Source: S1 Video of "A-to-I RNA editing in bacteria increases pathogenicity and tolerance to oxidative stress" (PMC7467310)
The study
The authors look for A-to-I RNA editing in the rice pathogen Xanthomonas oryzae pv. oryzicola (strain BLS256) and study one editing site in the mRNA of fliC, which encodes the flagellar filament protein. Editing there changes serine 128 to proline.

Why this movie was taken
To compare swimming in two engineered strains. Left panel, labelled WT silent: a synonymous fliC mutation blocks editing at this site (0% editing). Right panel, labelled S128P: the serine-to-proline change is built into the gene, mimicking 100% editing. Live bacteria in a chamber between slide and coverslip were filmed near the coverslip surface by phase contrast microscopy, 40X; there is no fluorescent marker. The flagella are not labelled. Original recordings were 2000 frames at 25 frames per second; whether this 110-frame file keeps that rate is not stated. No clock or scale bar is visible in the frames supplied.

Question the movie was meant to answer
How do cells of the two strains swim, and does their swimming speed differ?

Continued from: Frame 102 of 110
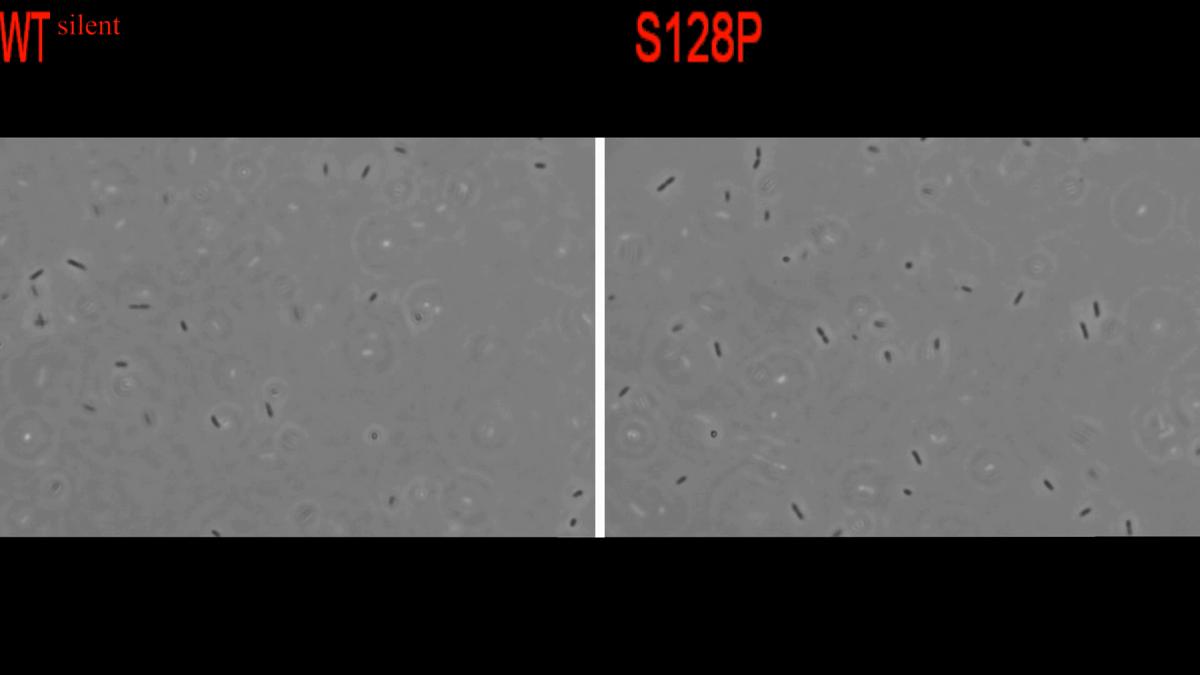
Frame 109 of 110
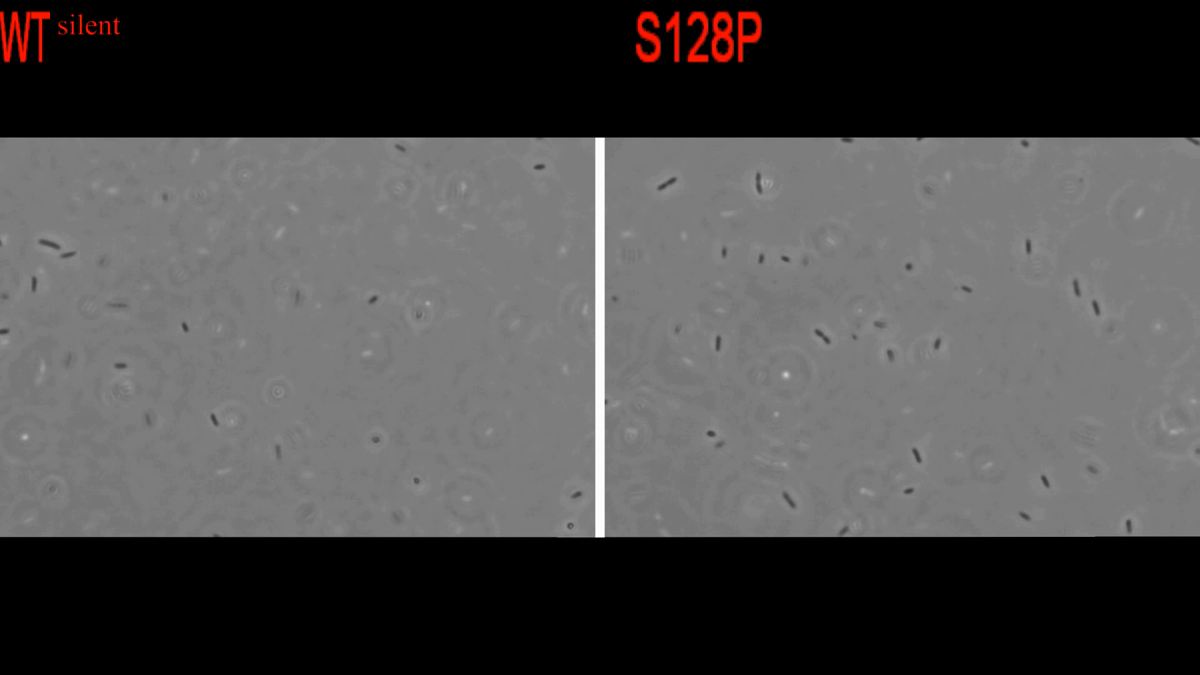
Three S128P motors are now running in the opposite direction from before. The swimmer that had descended past its stationary neighbour backs upward past it again. The cell that had arced clockwise down-left retraces its arc upward, bending anticlockwise, so its curvature flips with swimming direction, as wall drag on a pushed versus a pulled cell predicts. The short cell that had stalled backs up-right along its own axis. The earlier reversed cell, low in the panel, arcs clockwise from down-left to up-left. The end-to-end pair stays together as it moves down, strengthening the daughter-cell reading without proving it.

In WT silent, flagellar thrust resolves the compact cross into two swimmers, one leaving at the left edge and the other moving up, so it was an overlap rather than one cell tipping end-on. Above them, two cells pass in opposite directions, forming a brief V; one flattens clockwise, the other anticlockwise. The level rod I thought might be caught on the glass instead backs up to one body length leftward while blurring, probably a motor reversal as it leaves the focal plane.

The clearest swimmers cover about three to three and a half body lengths in both strains, so both filaments clearly work and no speed difference shows.

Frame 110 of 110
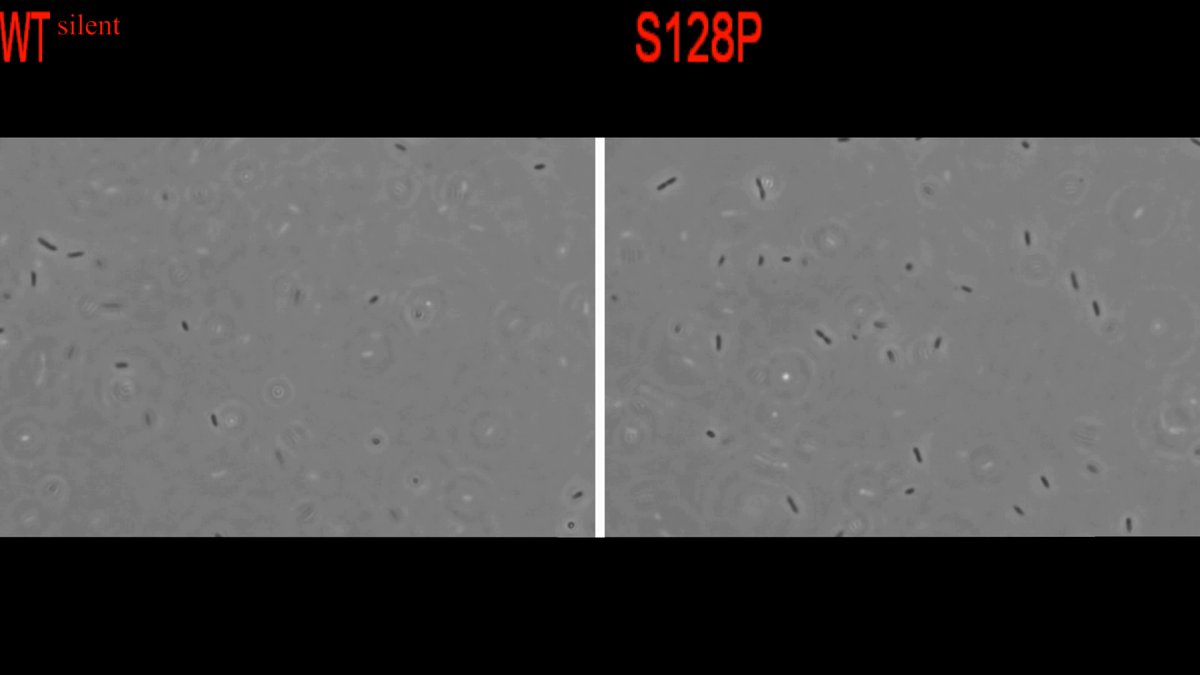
Flagellar thrust advances the fastest cells by up to about half a body length in this single frame step, in both strains. In WT silent, the left-edge V opens as the shorter cell moves right and its longer partner edges up-left, tilting clockwise, so this pair did not stick either. The rod that had backed up shifts slightly farther left and stays blurred, which fits a continued reversal near the edge of focus.

In S128P, the reversed swimmer passing its stationary neighbour moves farther upward, widening the gap. The arcing cell low in the panel keeps going up-left. The end-to-end pair moves down still joined, so undivided daughters remain likely but unproven.

Over the whole movie, proline at residue 128 clearly leaves FliC able to build filaments that give thrust in both motor directions: swimmers in both strains run, curve and reverse. Typical swimmers advance about a third of a body length per frame in both, so any speed difference is too small for these thirty or so tracks per strain to show.

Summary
Each Xanthomonas cell probably swims with one rotary motor turning a helical filament of FliC; the flagellum is invisible here, so thrust is inferred from movement. With no clock, times are frame numbers. At frame 3 both strains are dispersed single rods. By frame 13 cells in both swim in different directions past stationary neighbours, which rules out simple flow. Two WT silent neighbours swimming oppositely at frame 56 confirm this. Cells in both strains also reverse, backing along their own axis instead of turning round: WT silent near frames 28, 49, 77 (two cells), 83 (two) and about 105; S128P near frames 7, 10, 16, 25, 40, 46 (two), 64, 88 and 101-102 (three). Paths curve in both senses in both strains. In S128P the sense usually flips when a cell reverses, which fits drag on the nearby glass acting oppositely on a pushed and a pulled cell. Cells repeatedly sharpen or fade as they change depth. Close encounters mostly resolve without sticking: S128P at frames 36-51, WT silent at frames 70-75 and 91-110. One WT silent cell backs along its path from frame 77, passes a probably tethered rod twice and keeps going until it blurs at frame 102. Both strains still swim at frame 110.

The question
The movie answers most of this. How they swim is clear: both strains make propelled, straight or curving runs broken by reversals, so S128P filaments work in both motor directions. In-plane speed does not differ detectably: swimmers tracked near focus average 5.8 pixels per frame in WT silent (34 tracks) and 5.7 in S128P (30 tracks), about a third of a body length per frame in each. The S128P to WT silent ratio is 0.98, with a 95% range of 0.86 to 1.12. A difference beyond about 15% is therefore unlikely in this clip, but a smaller one could exist. The estimate ignores motion in depth, treats broken tracks as separate cells and covers one field per strain. Repeated frames (about every fifth until frame 78) are followed by larger steps, so they distort single steps but not these averages. Absolute speed needs the frame rate and scale.

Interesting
1. S128P paths look more curved and perhaps reverse more often. Over 12 frames a typical S128P cell turns about 42 degrees against 22 in WT silent (22 and 30 tracks, p about 0.04), and I find about 12 reversals against 7, in fewer tracked cell-frames. Confidence is low: the reversal difference could be chance (p about 0.1), and cells nearer the glass curve more. The filament change might alter helix shape or simply how close cells swim to the surface. Tracking many cells in three dimensions, near and far from glass, would separate these.

2. Curvature flips with motor direction. In eight of eleven tracked S128P reversals the path bends one way before and the other way after (for example frames 40, 64 and 101); the other three are nearly straight on at least one side. Confidence is fairly high for S128P, but WT silent cells run too straight around their reversals to test it. In Vibrio cholerae, forward runs near a surface curve as expected of a pushing helical flagellum, and backward runs usually curve more (PMC8478464). Labelled flagella would show which runs are pushed.

3. More S128P cells hold position: 17 sites keep a nearly stationary cell in at least 80 of the 108 picture frames, against 9 in WT silent. The S128P filament might alter attachment to glass. I am confident that cells stay put, but not that strains differ, since this is one field each and focus and density vary. Counting attached cells at matched density, with and without washing, would test it.

